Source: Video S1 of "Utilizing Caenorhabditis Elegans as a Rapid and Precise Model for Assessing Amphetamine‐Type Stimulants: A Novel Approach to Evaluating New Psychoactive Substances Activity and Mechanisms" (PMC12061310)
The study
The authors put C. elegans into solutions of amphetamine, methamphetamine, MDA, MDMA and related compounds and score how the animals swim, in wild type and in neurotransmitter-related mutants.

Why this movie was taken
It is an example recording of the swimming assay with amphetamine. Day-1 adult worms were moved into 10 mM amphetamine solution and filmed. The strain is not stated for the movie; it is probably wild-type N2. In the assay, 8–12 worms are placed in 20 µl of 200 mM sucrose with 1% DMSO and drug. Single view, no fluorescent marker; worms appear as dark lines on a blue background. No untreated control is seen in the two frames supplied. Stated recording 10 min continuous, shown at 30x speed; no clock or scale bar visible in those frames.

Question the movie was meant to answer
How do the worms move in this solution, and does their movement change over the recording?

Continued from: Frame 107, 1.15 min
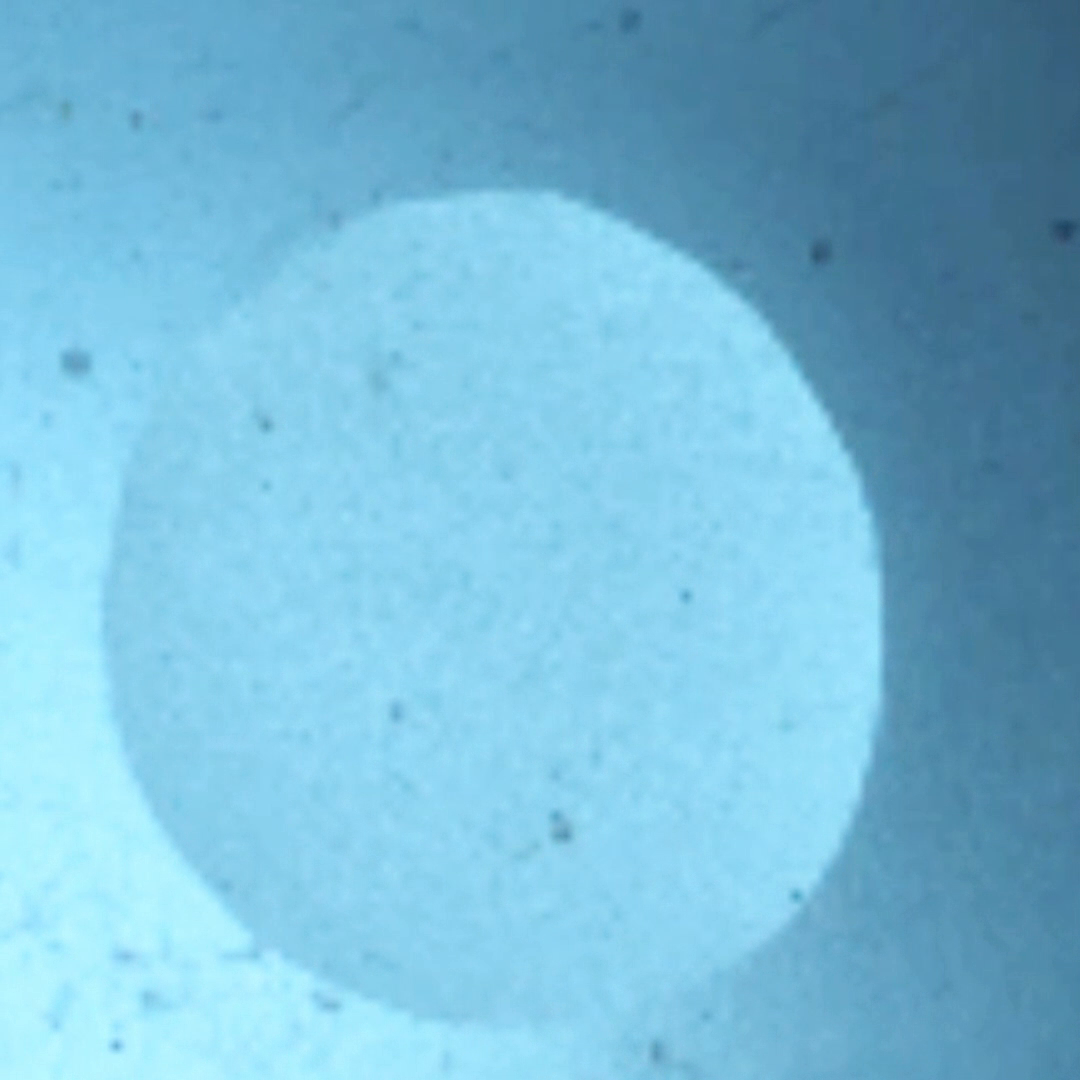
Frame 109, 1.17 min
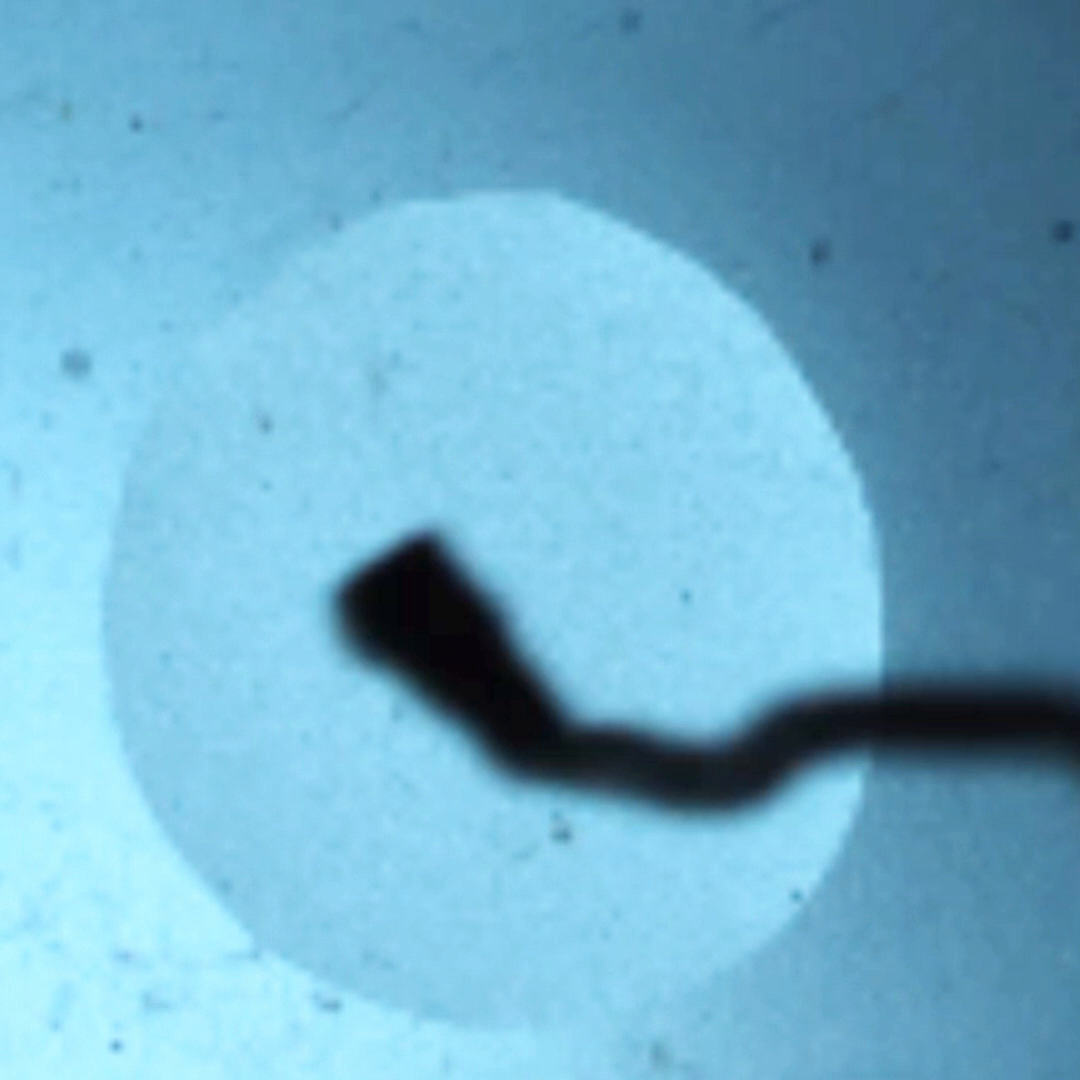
The worms are probably about to meet the drug, but none is yet visible in the liquid, so exposure still cannot be dated. A bent wire with a broad, flattened end now hangs over the middle of the drop, which is the form of a platinum worm pick. Its blurred edges, with the drop's outline and specks undisturbed, suggest that it is still above the liquid. The opaque blade could hide any animals stuck to its underside.

Worms are usually lifted on a dab of bacteria. If so here, they would come off food, which dopaminergic mechanosensory neurons are known to detect by touch and which slows crawling. Their dopamine state may therefore be shifting just as amphetamine arrives. Animals may also float free one by one, staggering each worm's exposure.

Correction: the earlier straight, pale-centred object does not match this pick, so it may have been another tool and not a failed transfer.

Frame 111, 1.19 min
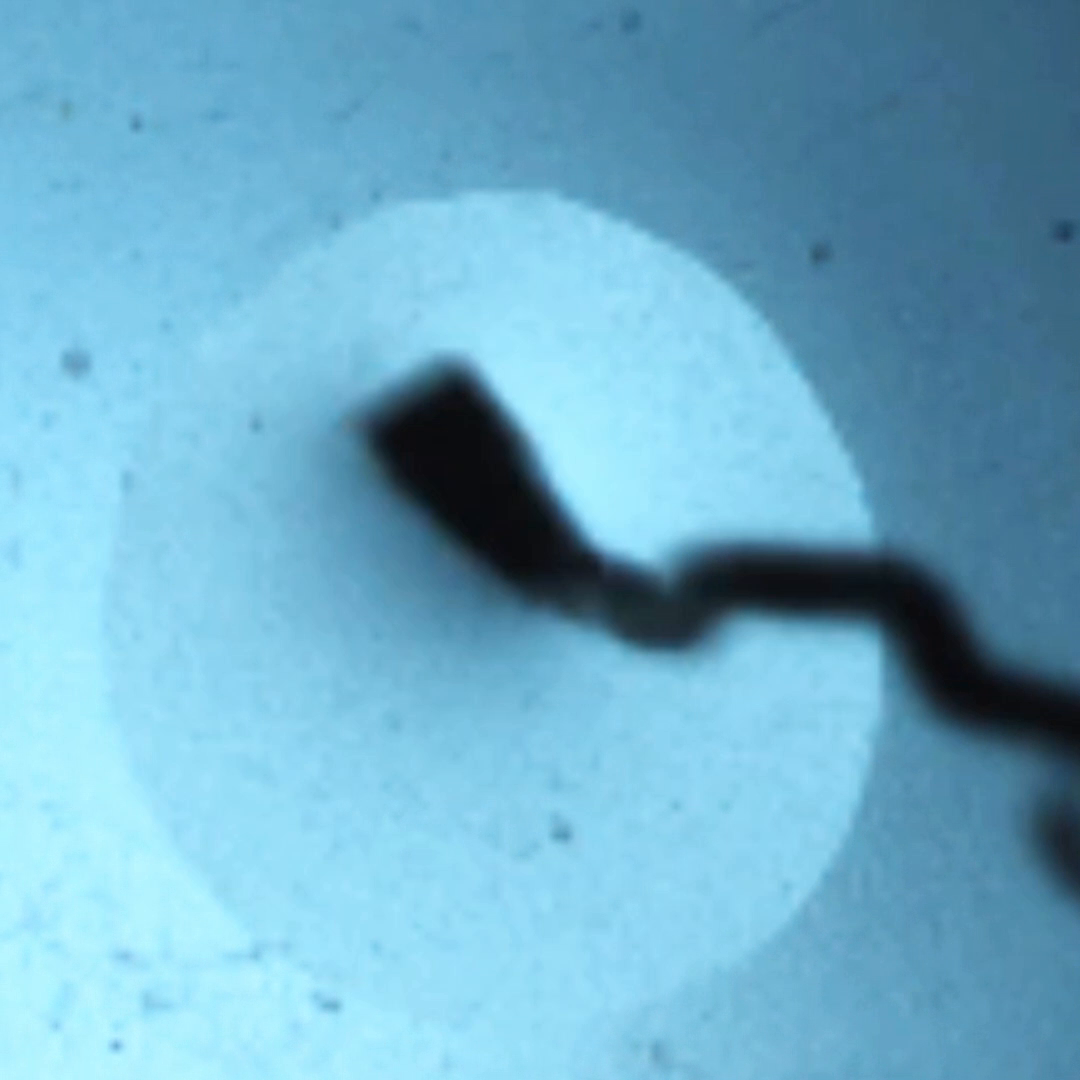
Any worms carried on the pick are probably meeting the drug solution now, so this is the best candidate so far for the start of exposure, although no animal is yet visible free in the liquid. The blade appears to have touched the drop: broad shading has appeared along one side of it and a bright zone along the other, as expected when liquid climbs the metal and its tilted surface bends the light. A shadow from a pick held just above is a less likely alternative.

Wetting should loosen the bacterial dab and free the worms, which would lose the surface grip they crawl with and would have to switch to swimming. Amphetamine should act later than contact, because the cuticle slows its entry; that barrier is one reason millimolar doses are commonly used in worms. The first bends would therefore mostly reflect handling and sudden immersion. The sucrose itself is probably a small load, since 200 mM is used in such assays to give a physiological osmolarity (PMC10487411).

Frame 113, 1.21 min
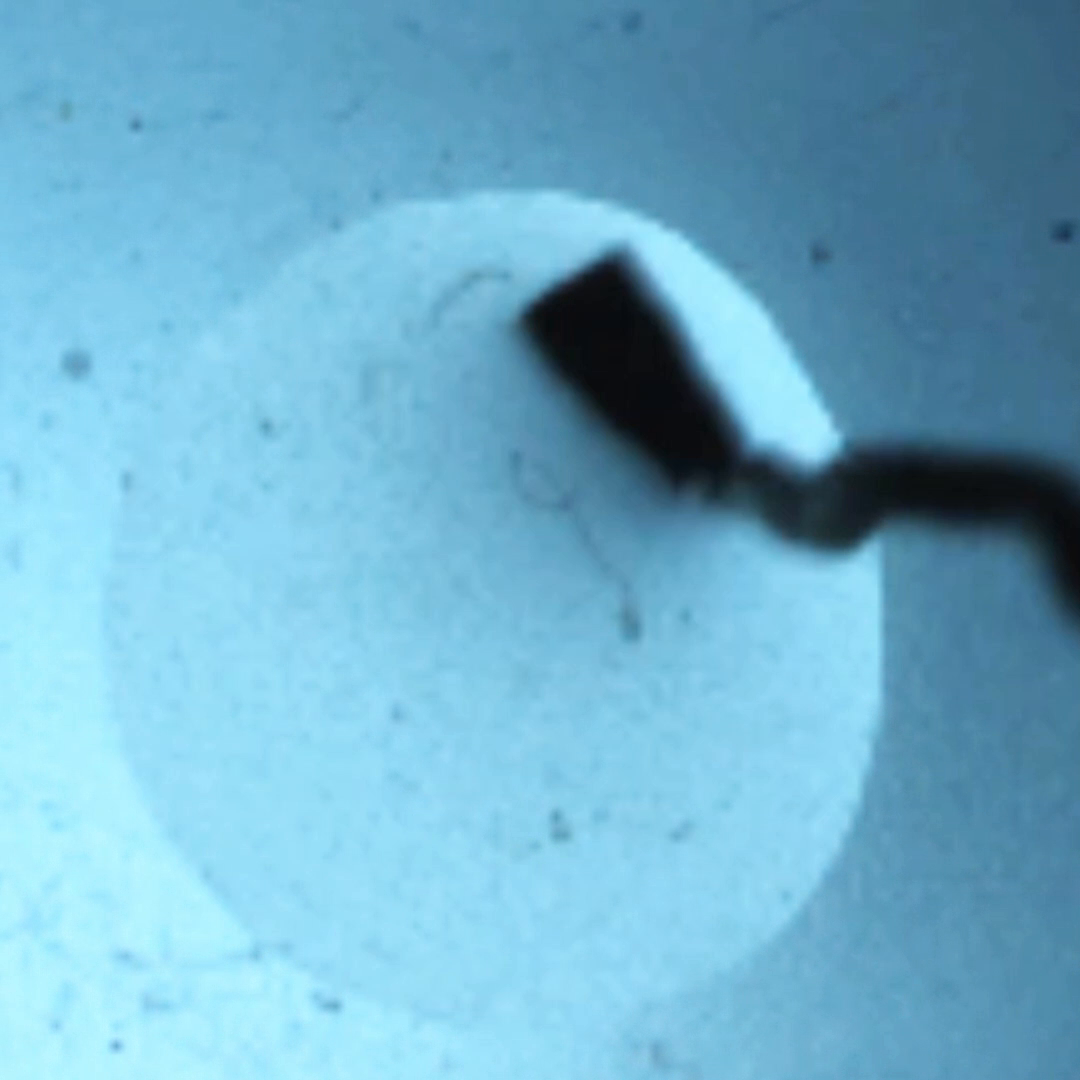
The worms' exposure to the drug solution has probably just begun: the pick has wetted the drop and left material behind as it moved from the middle toward the margin. A soft arc next to the blade has roughly the length and curve of a worm and was absent before, so it may be the first animal released. Its single, smooth bend could be a swimming posture or simply the shape it had on the pick, and no bending cycle is seen yet.

The long, kinked thread ending in a dark clump is about as thick as the arc, so it is probably one or more worms lying end to end or overlapping. A strand of bacterial slime drawn off the blade is a less likely alternative for the thread, though the clump may be part of the dab. New specks also support release of the dab, and so strengthen the case for contact over a shadow. Other worms may still be under the blade, making their exposure staggered. Any amphetamine effect on dopamine release should lag behind this moment.

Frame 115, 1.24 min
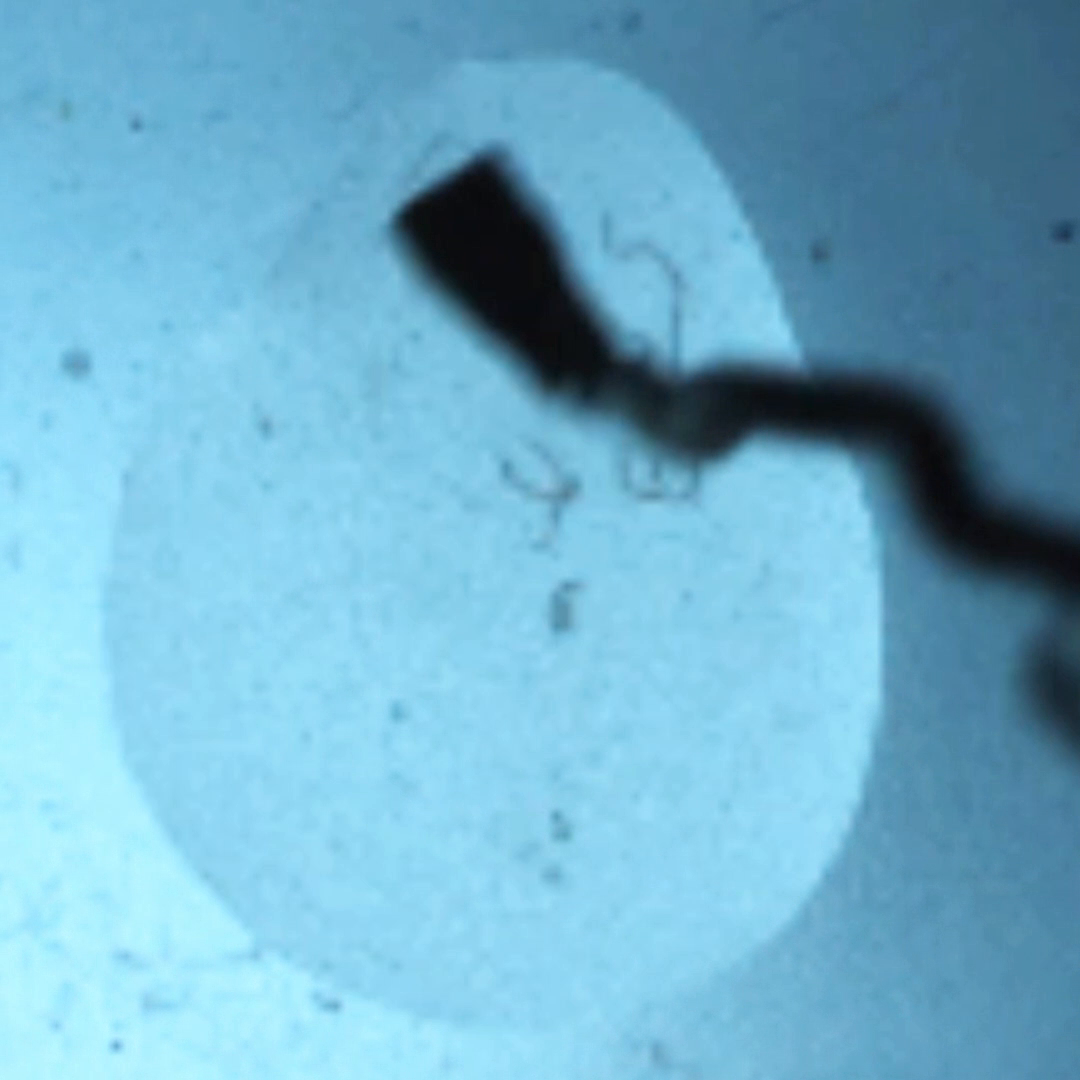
The worms are now in the drug solution, so exposure begins at about 1.2 min. Several thin, curved bodies, perhaps four to six, lie free beside and below the pick, though overlap and the blade prevent a full count. Their shapes range from a long body with a hooked end to tight U-bends and tangles. This fits animals bending their muscles after sudden loss of surface grip, but the pick has also stirred and dragged the liquid, so not every shape need be active.

These early postures probably reflect handling and immersion more than amphetamine, which has had little time to enter and release dopamine. Deep bends already at this stage would mean that tight curvature alone is not a drug sign.

The pick has pulled the drop's edge into the extension seen in the opening views, strengthening the case that those were a preview of later exposure.

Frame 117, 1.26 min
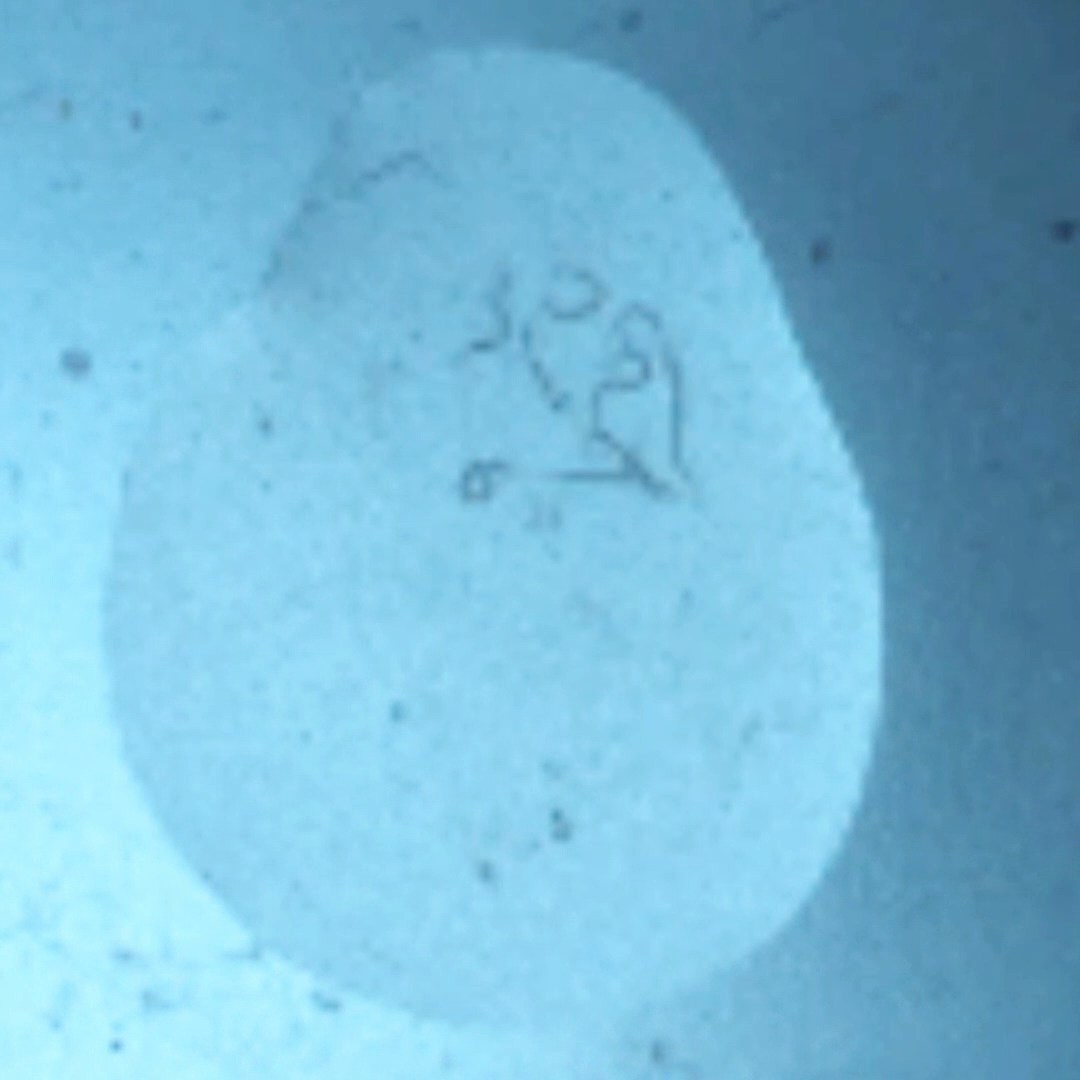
The pick is out and the worms are now free in the drug solution, so this is the first clear view of the group, seconds into exposure. About seven or eight adults can be separated near the release point, though the count is uncertain where bodies cross, and a further worm lies apart, stretched inward from the notch the pick has left in the drop's edge. That animal may be partly held there by surface tension.

Most have changed shape or place, and they differ: one is wound into a tight coil, some form C- or S-bends, and others are nearly straight. Such variety fits independently running motor circuits, with straight bodies perhaps passing between bends, though fluid stirred by the withdrawing pick could also move them. One nearly straight segment stays close to where a body lay before, so not every animal need be bending.

The coil supports the view that tight curvature alone is not a drug sign, since amphetamine has had little time to enter. Successive views are about a second apart, too coarse to count swimming bends of one or two per second; posture and displacement are safer readouts.

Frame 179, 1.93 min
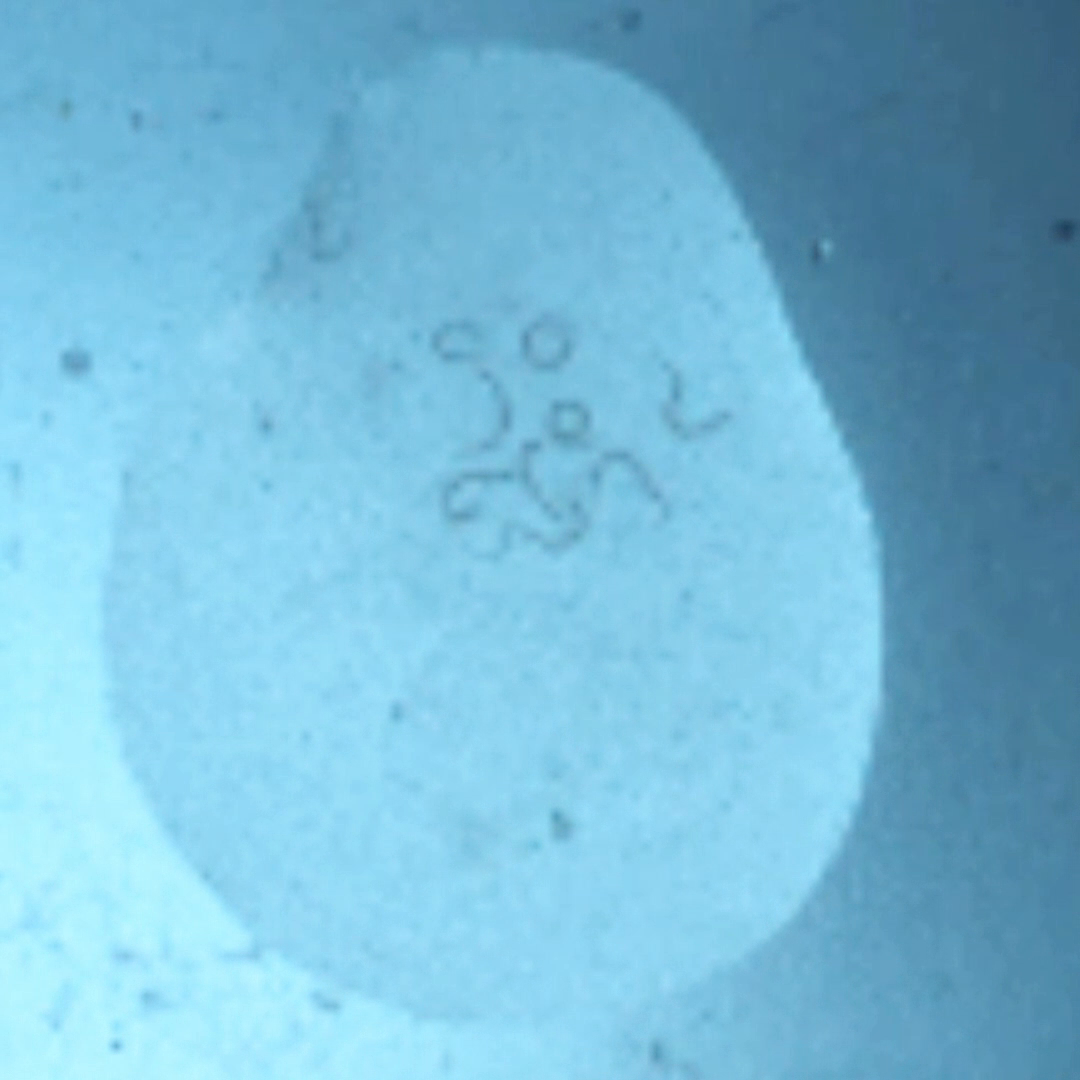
The worms bend actively only briefly before their movement slows. For roughly the first ten to fifteen seconds most bodies take a new shape at nearly every view, about 1.3 s apart, and the worm at the drop's margin flexes first to one side and then the other, as swimming strokes would. After that the group's changes drop sharply and most animals hold bends.

The coil at the lower left then stays a ring with a short tail; the uppermost worm passes from a hook to a ring and stays curled, and a central worm remains ringed for most of the interval. Ordinary swimming would give a new bend phase at nearly every view, so chance sampling is an unlikely explanation for such persistence.

The muscle is not fully paralysed. The worm on the right changes from a loop to a wide U, the dark tangle loosens into separate bodies, and the margin worm still changes shape, though it stays at the notch. About nine or ten animals can now be separated, and they have barely dispersed.

A held ring suggests that contraction on one side is no longer handed to the other. Amines released by the drug could be disturbing the motor circuit already, and the delay of several seconds fits a drug that must first enter. Handling remains possible without a control; osmotic shock is less likely, since this sucrose concentration is close to physiological (PMC10487411).

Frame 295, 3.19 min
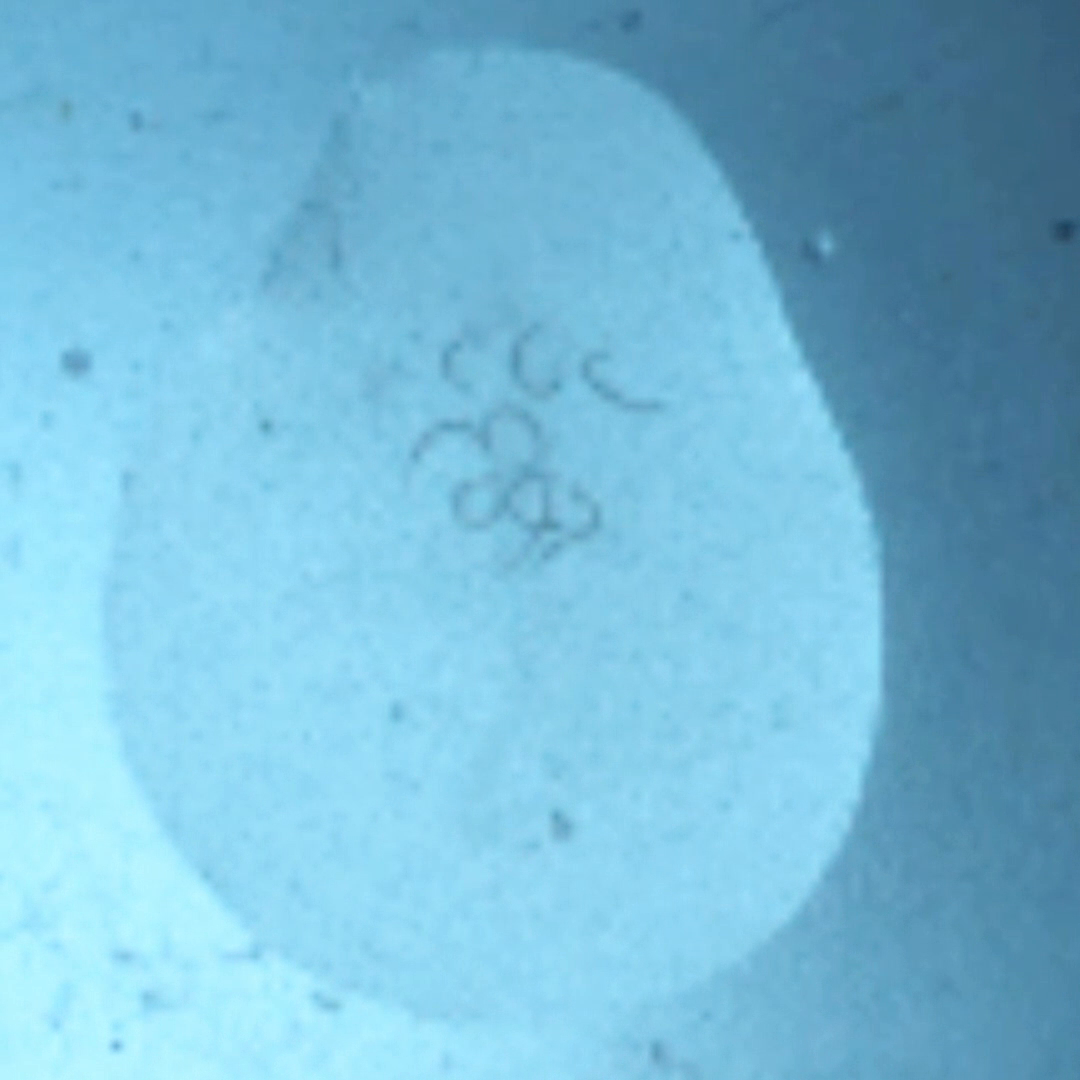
About two minutes after release, the worms have nearly stopped swimming: most bends change gradually over tens of seconds, with no sign of the regular alternation of a stroke. The uppermost ring stays closed for almost a minute before opening into a U. The lower-left hook tightens into a ring, while the rightmost worm settles into a wide curve and holds it.

Some bodies still contract on both sides. Early on, the arc at the left of the group reverses its curvature before becoming an arch, and a worm at the lower right keeps refolding. Late in the interval the central ring unwinds through an S-bend and closes into an arch, all within about ten seconds. An S needs opposite bends in one body at the same time, so this was probably an active movement, and the arch then holds without a further stroke.

The upper ring opening without a clear opposite bend suggests that one-sided contraction is fading in some animals, while others still make single bends. Released dopamine acting through DOP-3 could reduce motor-neuron drive, while LGC-55 could alter muscle tone; neither is tested here. In earlier assays, wild-type worms mostly kept swimming in similar sucrose (PMC5972276), which makes osmotic shock less likely, though this movie lacks that control.

